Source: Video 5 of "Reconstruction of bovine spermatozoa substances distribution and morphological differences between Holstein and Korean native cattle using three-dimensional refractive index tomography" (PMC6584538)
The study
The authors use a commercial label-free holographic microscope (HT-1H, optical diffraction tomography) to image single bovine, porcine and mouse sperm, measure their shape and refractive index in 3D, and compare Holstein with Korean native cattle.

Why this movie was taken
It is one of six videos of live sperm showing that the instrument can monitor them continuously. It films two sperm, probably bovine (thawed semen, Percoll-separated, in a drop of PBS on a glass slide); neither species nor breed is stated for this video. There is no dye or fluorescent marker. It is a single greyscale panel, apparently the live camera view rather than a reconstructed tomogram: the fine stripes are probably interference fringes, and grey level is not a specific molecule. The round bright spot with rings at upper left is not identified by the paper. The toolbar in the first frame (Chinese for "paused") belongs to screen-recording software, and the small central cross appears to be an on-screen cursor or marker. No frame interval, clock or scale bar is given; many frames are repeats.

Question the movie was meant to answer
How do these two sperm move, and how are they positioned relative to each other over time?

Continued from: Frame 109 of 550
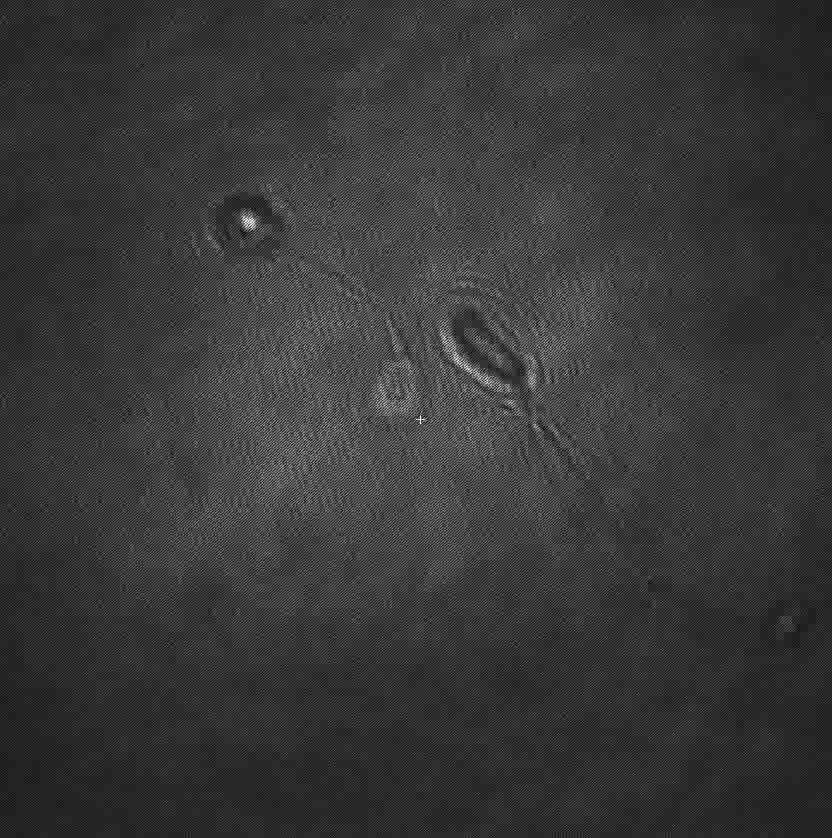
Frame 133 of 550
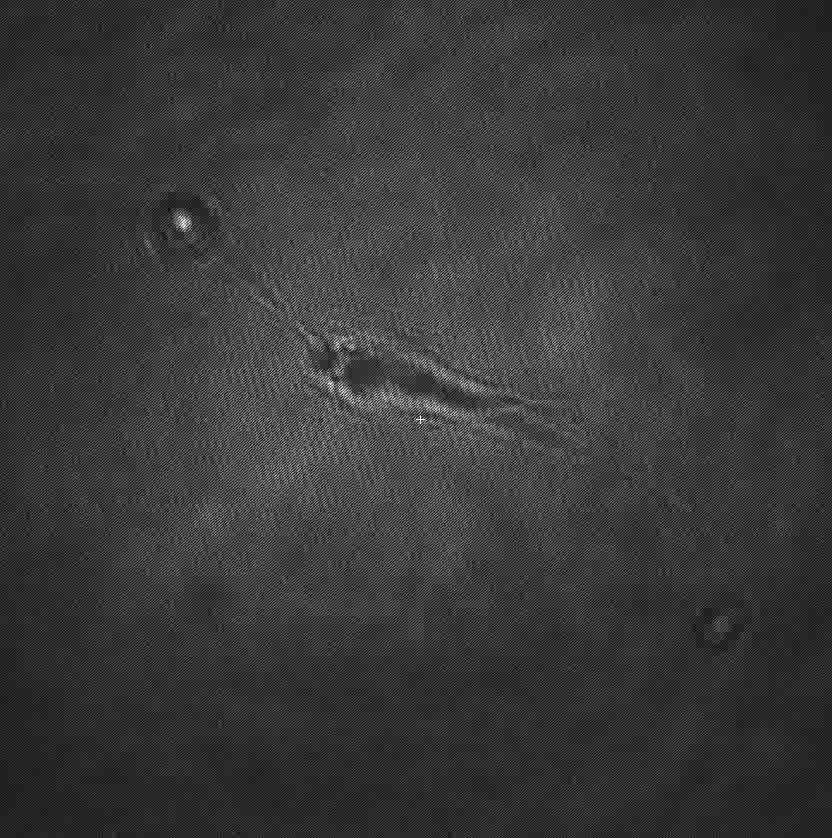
The second sperm swings to and fro beside a neighbour that still hangs from its bent neck, so the separation was only one phase of their repeated jostling. Its broad oval head narrows to a slim outline running clear of the first cell, as a flat paddle would when rolling edge-on. It then flips to face the first head, swings off again as a short dense hook, and returns once more. Behind the turned head the tail appears as a fan of lines spreading from one neck, probably one flagellum sweeping through its beat during an exposure.

The first head changes from a pale oval to a compact, strongly refracting patch on the same bent tail, consistent with a roll or tilt. It then loses the bend, and its tail runs almost straight into one dense, tapering outline longer than a single head, most likely the two heads nearly in line. Contact remains unproven. The outer part of this tail still leads toward the ringed spot, modestly favouring a tail caught there.

The spot shifts sideways by a little more than half a head length in a few frames and then stops, and the pair moves with it. This is probably stage movement rather than swimming; the turning and overlap are the cells' own.

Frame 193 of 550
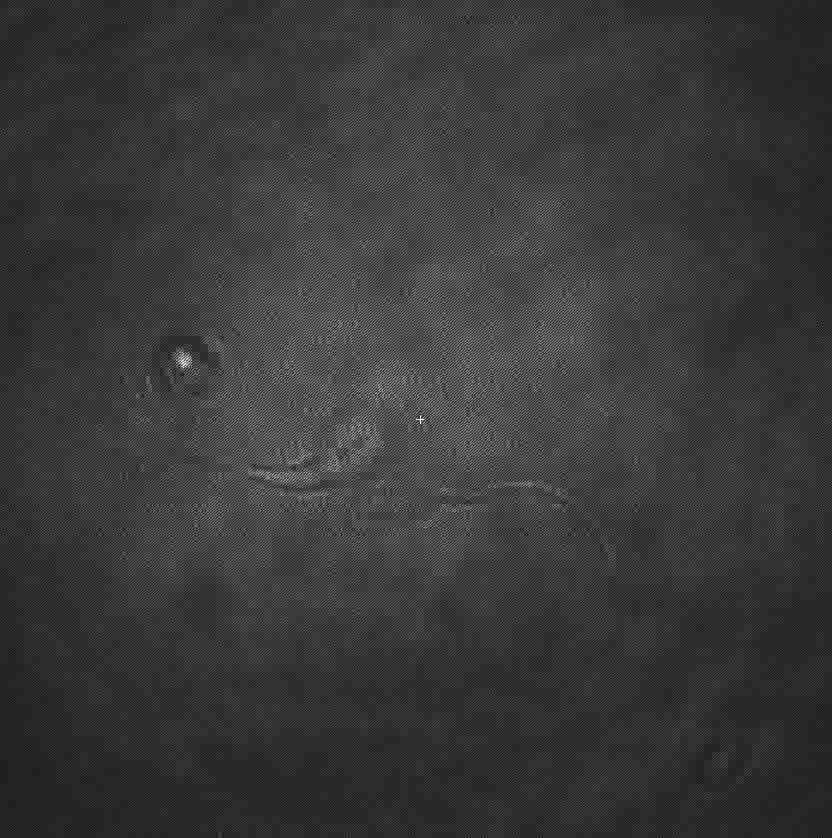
The second sperm keeps beating strongly and now shows its flagellar wave most clearly: its tail rises into a smooth crest and curves down, with a shallower reverse bend probably before it. Sliding switched between sides of the axoneme would produce such a wave. The stretch next to the head is blurred, so the reverse bend is less certain than the crest.

The heads part again after the dense overlap. The second shows a broad oval face, merges into an arch with its neighbour, then appears slim and steep, consistent with more rolling. The first head passes from raised on a bowed tail, to nearly in line with a straight one, to hanging small and compact at a sharp neck bend, with the second head clearly separate beside it. Finally the first cell is the slim curved outline, and the pale oval at its end is probably its own head raised again. This repeated change of neck angle suggests active bending, though pushes from the neighbour could contribute.

That curved tail no longer points to the ringed spot, which weakens my idea that it is caught there. The spot and edge object shift equally along one axis in two short steps, and the pair moves with them, as expected if the stage was moved. The spot then holds nearly still while the cells keep turning, confirming that these turns are their own.

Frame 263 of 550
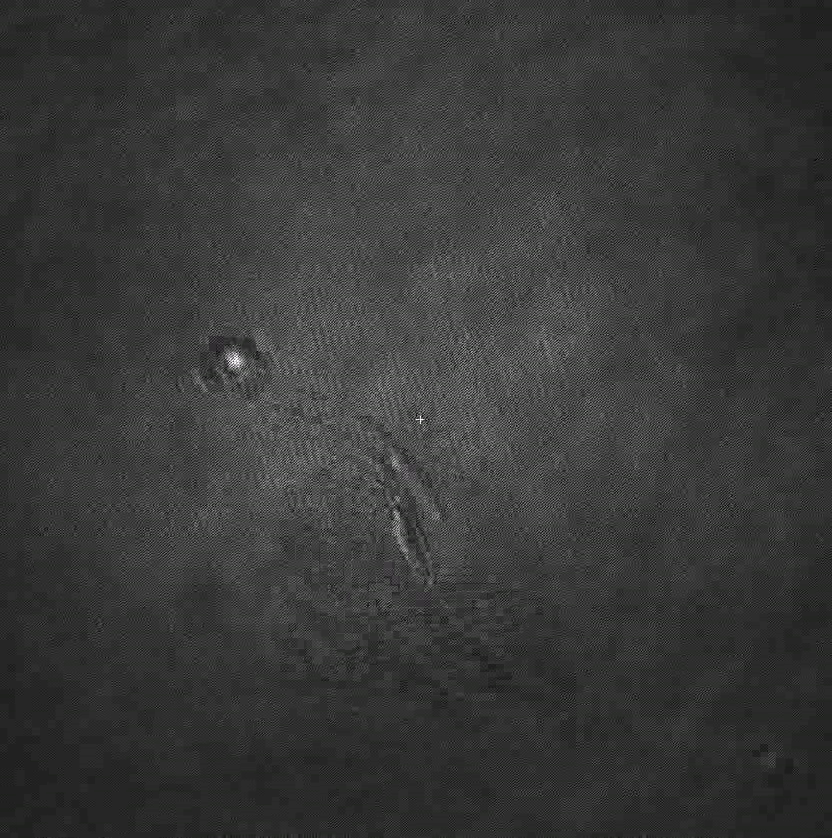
Both sperm keep turning beside each other, and the first is again probably swinging from the end of its tail. Its bowed flagellum leads from near the ringed spot toward the heads at the start, and a faint arc does so again at the end. This revives the tethering idea I had weakened, although attachment remains unproven.

The second cell shows a broad oval head, then a slim, crisp one, while its tail still trails away, consistent with further rolling. Everything then blurs, including the spot and edge object, so a focus change probably accounts for much of the broadening here. Two dense patches, probably the heads, next separate by about a head's length before ending as slim, steep, nearly parallel outlines that partly overlap. The smeared texture beyond them may be the second flagellum, beating or defocused.

The spot and edge object move sideways together late on, so that displacement is drift or stage movement. The cells' separation and return are their own, again arguing against rigid head-to-head adhesion.

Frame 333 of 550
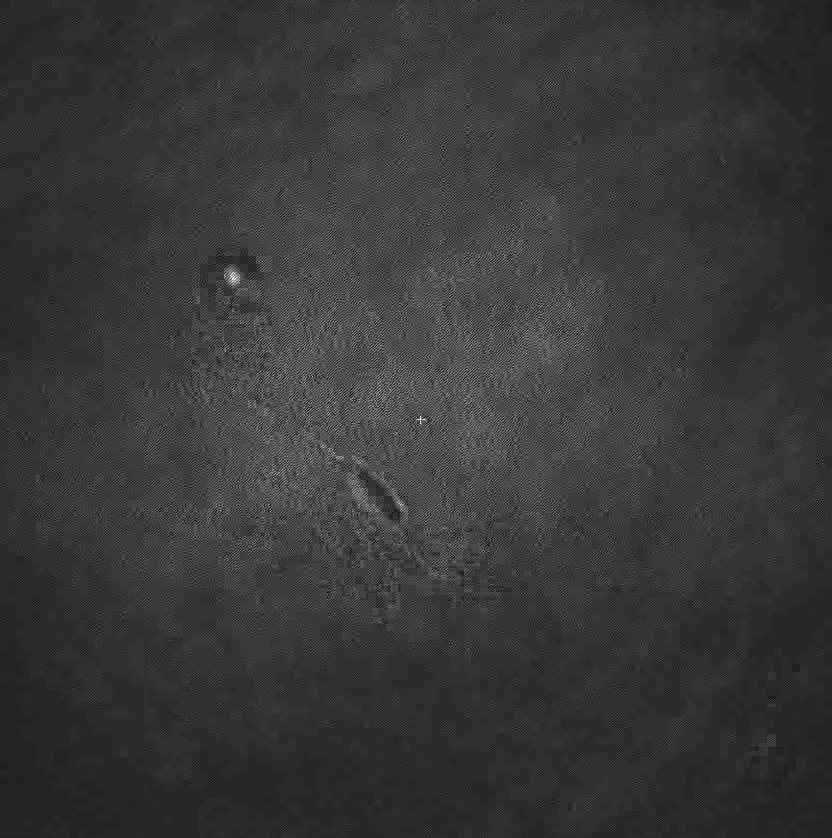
The two sperm go on jostling and rolling without leaving. Their nearly parallel heads first collapse into one compact, looped patch, then reopen as a slim head beside a paler one. The blur that follows also swells the ringed spot, so it reflects a focus change more than rolling.

A clear separation follows. The second sperm appears as a crisp outline kinked at the neck, its head probably edge-on, well away from the first cell. The first tail then runs almost straight from near the spot to a small, compact head at its end, while the second head lies clear of it with its own tail trailing the other way. The outlines later overlap and cross, probably at different depths, with both tails drawn out nearly in one line.

By the end only one head is clear, elongated and almost in line with a tail leading back toward the spot. This is probably the first cell with its neck bend relaxed; the second may lie in the blurred texture beyond.

The spot shifts sharply along one axis over a few frames and the head moves much the same way. Earlier steps of this kind carried the whole field, so stage movement is more likely than a tail towing the spot.

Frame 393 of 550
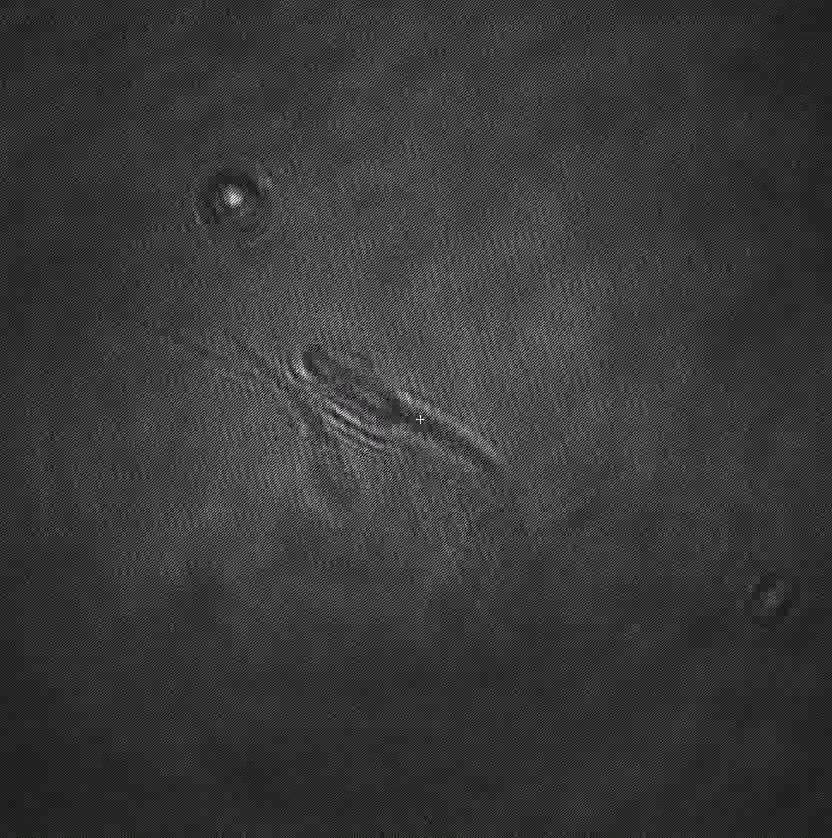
The two sperm keep beating against each other in opposite directions, and their heads end separated again, more as passing neighbours than as a bonded pair. After a spell in which the outlines blur and overlap, both flagella become visible: the first runs fairly straight, while the second bows into a smooth arc, so its axoneme is probably still bending. The second head then appears dense and heavily fringed, and finally lies slim and nearly in line with its own neck, consistent with rolling plus a change in depth. The first cell's head is probably the fainter oval beside it, now angled away at a bent neck.

The ringed spot and the edge object jump together by similar amounts, then hold still while the cells keep turning. This supports drift or stage movement over a tail towing the spot. The first tail now passes well to one side of the spot, further weakening the tethering idea I revived. Obstruction or a hidden attachment could still keep the pair here.

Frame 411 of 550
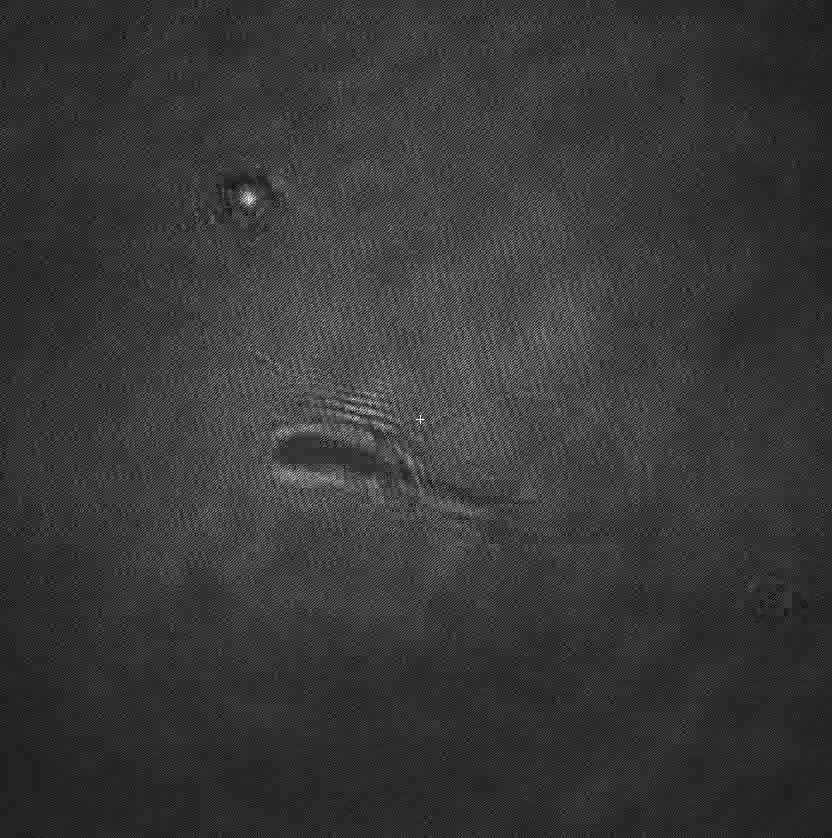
The second sperm swings its head back and forth across its neighbour, from one side of the first cell's tail and neck to the other, showing again that the pair can swap sides without leaving. Its head appears dense and fringed, blurs, thins to a steep outline, then reappears across the first cell as a broad, dense body, consistent with rolling and a change in depth. A sharp bend at its neck, with the tail still trailing away, suggests the flagellum helped to throw the head over.

Early on, the first head hangs as a pale oval from a bent neck. Midway, the first sperm straightens into a slim head nearly in line with its tail, so the bend has relaxed. It ends as a curved, fringed outline, probably its head and neck, overlapping the second cell's neck. Passage at different depths would explain the crossing more easily than rigid head-to-head adhesion, though contact or a flexible tether remains possible.

The ringed spot stays still through most of this and shifts only at the end, so stage movement cannot account for the crossing.

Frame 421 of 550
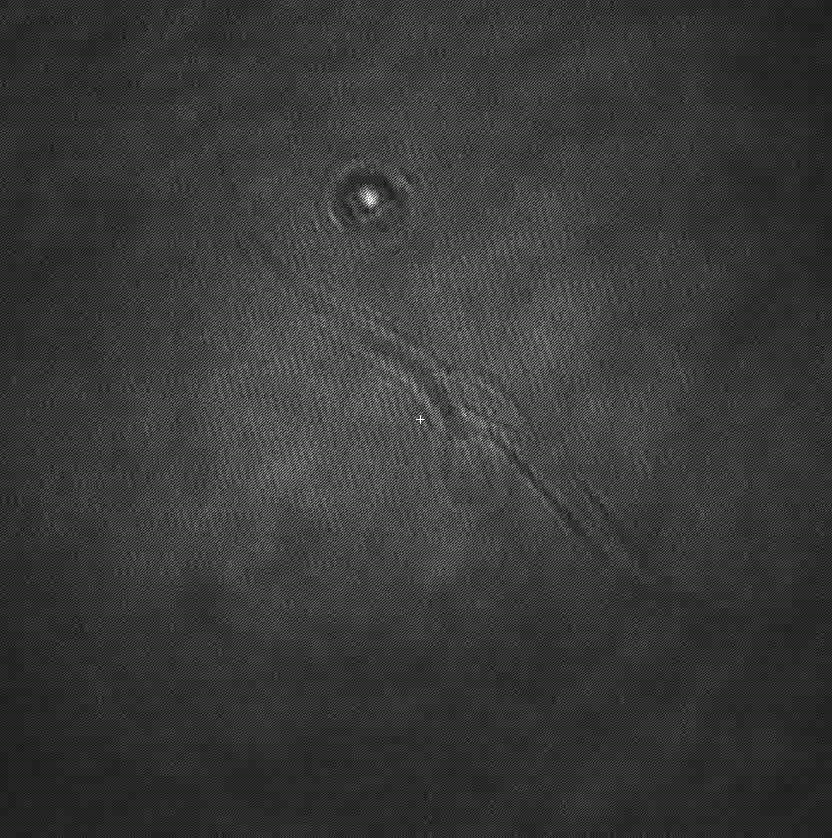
The two sperm are carried sideways together but keep rolling and turning against each other, ending almost in line with their tails running apart. The second cell's dense, broad head blurs, reappears elongated and about 30–40 degrees steeper, then thins to a crisp outline, consistent with rolling edge-on and changing depth. The first head is probably the pale loop beside it. The outlines then overlap again, so this separation was brief.

At the end, the second flagellum is nearly straight and partly doubled, more likely defocus than two tails. The first tail passes well clear of the ringed spot, further evidence against tethering there.

The spot and heads shift along one axis by similar amounts, slightly more than a head length in about six frames, so most displacement is probably stage movement rather than swimming. The spot then stops while the cells keep turning. The edge object seems fixed until it vanishes, probably because compression retained a stale image, so it is no reference here.

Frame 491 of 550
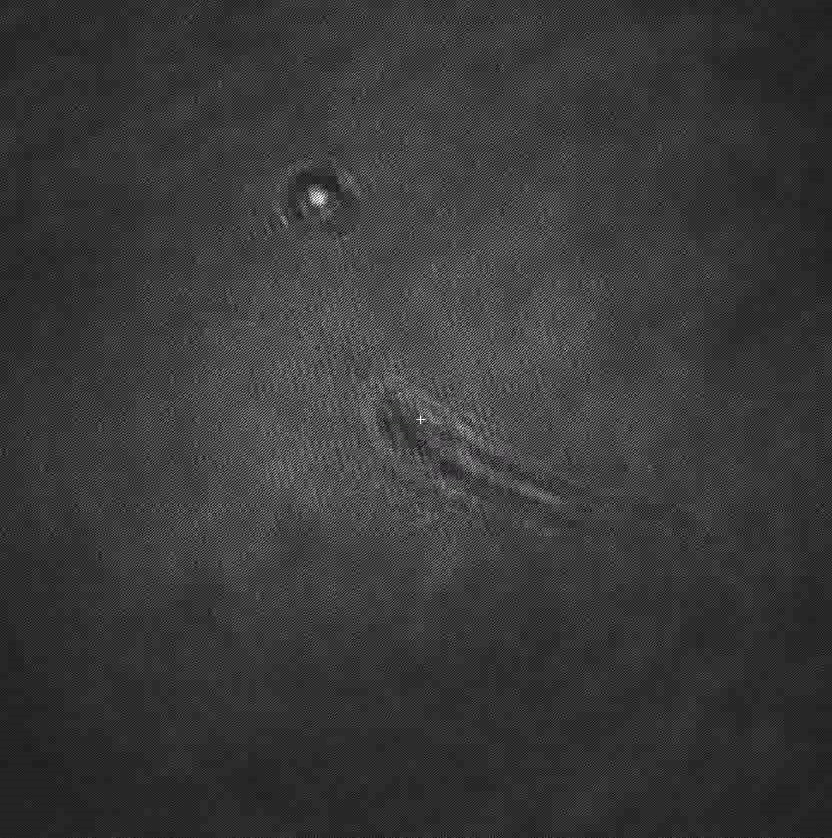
The second sperm makes a wide swing away from its neighbour and then comes back head-first, so its flagellum is still strong enough to reposition the whole cell. Its head starts slim and strongly fringed beside the first cell's pale, curved head. It then turns steeper and moves clear of the first cell, which for a moment leaves only a faint tail behind. The field is shifted the opposite way during this step, as the ringed spot shows, so stage movement cannot explain the parting.

The spot then stays still while the first cell comes back into view: its head appears at the end of its own tail, briefly dense, then slim and hooked sharply at the neck, with the second head clear beside it. The first cell therefore never left, and its neck bends once more.

The two meet again as the second head returns as a dense arch. They next lie side by side as two separate outlines, facing opposite ways, with the second now on the other flank of the first. Finally they overlap, and the second head ends broad and blunt with its tail trailing. The broadening fits a roll toward its flat face plus a change in depth. Repeated free parting again argues against a rigid bond, though a flexible link remains possible.

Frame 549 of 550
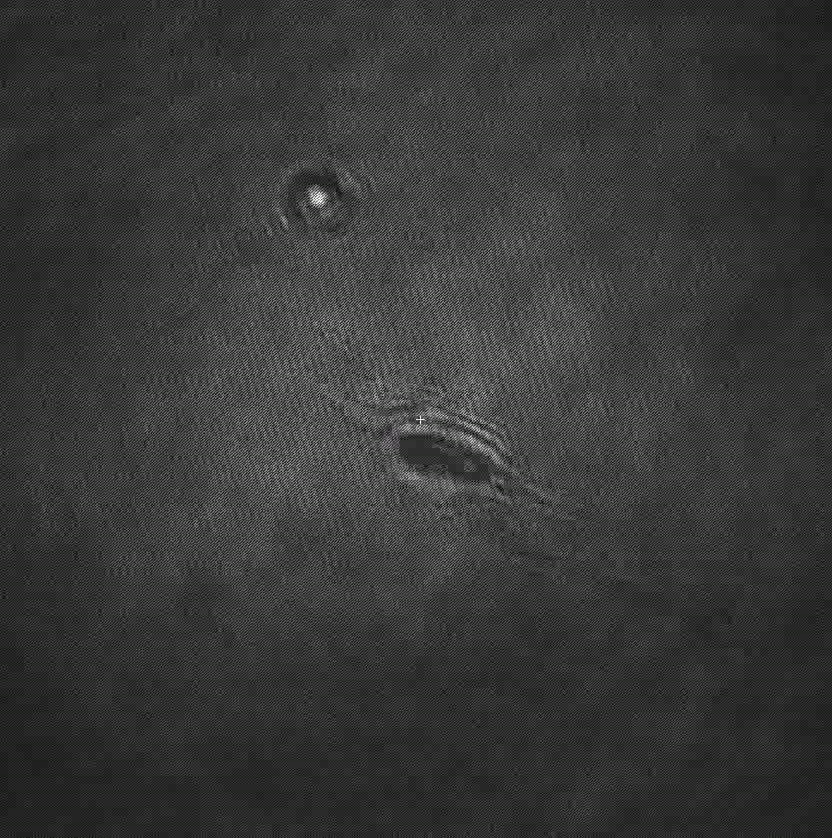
The two sperm end the movie still motile and still together, after parting and closing once more. The second head first swings clear of the first cell's faint streak, then both converge into one blurred patch. They separate into a pale oval on the first cell's tail, probably its head turned flat-on, and a steep, dense outline on the second's side. The first cell therefore probably rolls too. A crisp, slim outline then overlaps a rounded patch, too mixed to assign securely.

The second head finally settles as a dense, elongated oval with its tail trailing away. The first flagellum drops from a steep bend to a shallower curve along that head's flank, so it is probably still beating.

The ringed spot stays still throughout, so these movements are the cells' own. Across the movie, repeated parting and side-swapping argue against rigid head-to-head adhesion. Opposed thrust and mutual obstruction could explain why neither leaves, but a flexible link or hidden attachment to the glass remains possible.

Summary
Two label-free sperm keep moving for the whole recording but stay neighbours. In mammalian sperm generally, ATP-driven dynein slides axonemal microtubules, and the resulting tail bends turn and propel the head. Here, tails running apart push the two fronts toward each other. The recorder's clock gains half a second over frames 10–22, about 24 frames per second; if that rate holds, the movie lasts about 23 s. Only about two in three to three in four frames are fresh. Free bovine sperm beat at about 24 Hz and roll at about 6 Hz in another study (PMC8113191), so single beats cannot be followed here.

From frames 1–23 the heads swing, probably roll, and converge on one dense patch. By frame 25 two heads are distinct, and the second then flips repeatedly from one side of the first to the other. Clear space separates them at frames 89 and 109, they meet again by 133, and around 193 the second flagellum shows a clear wave crest. Overlap and parting continue, with clear separations at frames 313, 457 and 481. At frame 549 one dense head lies along the other cell's curved outline. Short shared shifts along one axis are probably stage movements; the turns are the cells' own.

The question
The movie answers partly. The second sperm beats strongly, swings its head and probably rolls, and its tail often blurs into a fan within one picture. The first seems to change pose more gradually, its head raised, in line or hanging from a bent neck. They alternate between overlapping (frames 23, 133, 549) and separating by roughly a head's width or more (frames 25, 89, 109, 313, 481), and they swap sides (frames 25–34, 405–411). Their tails usually run apart. Frames 25, 109 and 313 give the clearest evidence against rigid head-to-head adhesion. Measured against the ringed spot, the centre of their activity shifts by only about one head length over the movie. The first tail also moves well clear of that spot, so it is not held there throughout. Frames 333 and 549 show the limits: one cell is faint or overlapped, so its identity is uncertain. Without scale, faster imaging or resolved depth, the movie cannot give absolute speed, beat frequency, true separation or proof of contact.

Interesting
First, the pair parts repeatedly yet stays together. Opposed thrust, a flexible link or attachment to the glass could explain this. I am confident of the repeated encounters, but not of the cause. Fast 3D tracking, gentle flow and non-stick glass would help separate these explanations.

Second, the first cell bends sharply near its neck again and again (frames 54–66, 109, 181, 457, 493) and straightens between. Work on bovine sperm has linked head kinking during asymmetric beating to sliding within the neck's distal centriole (PMC8217517), but pushing by the neighbour or freeze–thaw damage could also bend it. I am fairly sure of the recurring bend and unsure of its origin. High-speed imaging of isolated fresh and thawed sperm would test this.

Third, vigorous turning yields little advance. Obstruction is the simplest guess; a hyperactivated-like beat after thawing or poor energy supply in PBS is more speculative. I am confident of the mismatch. Comparing solitary sperm in PBS and in energy-containing medium, with calcium imaging, would test these ideas.

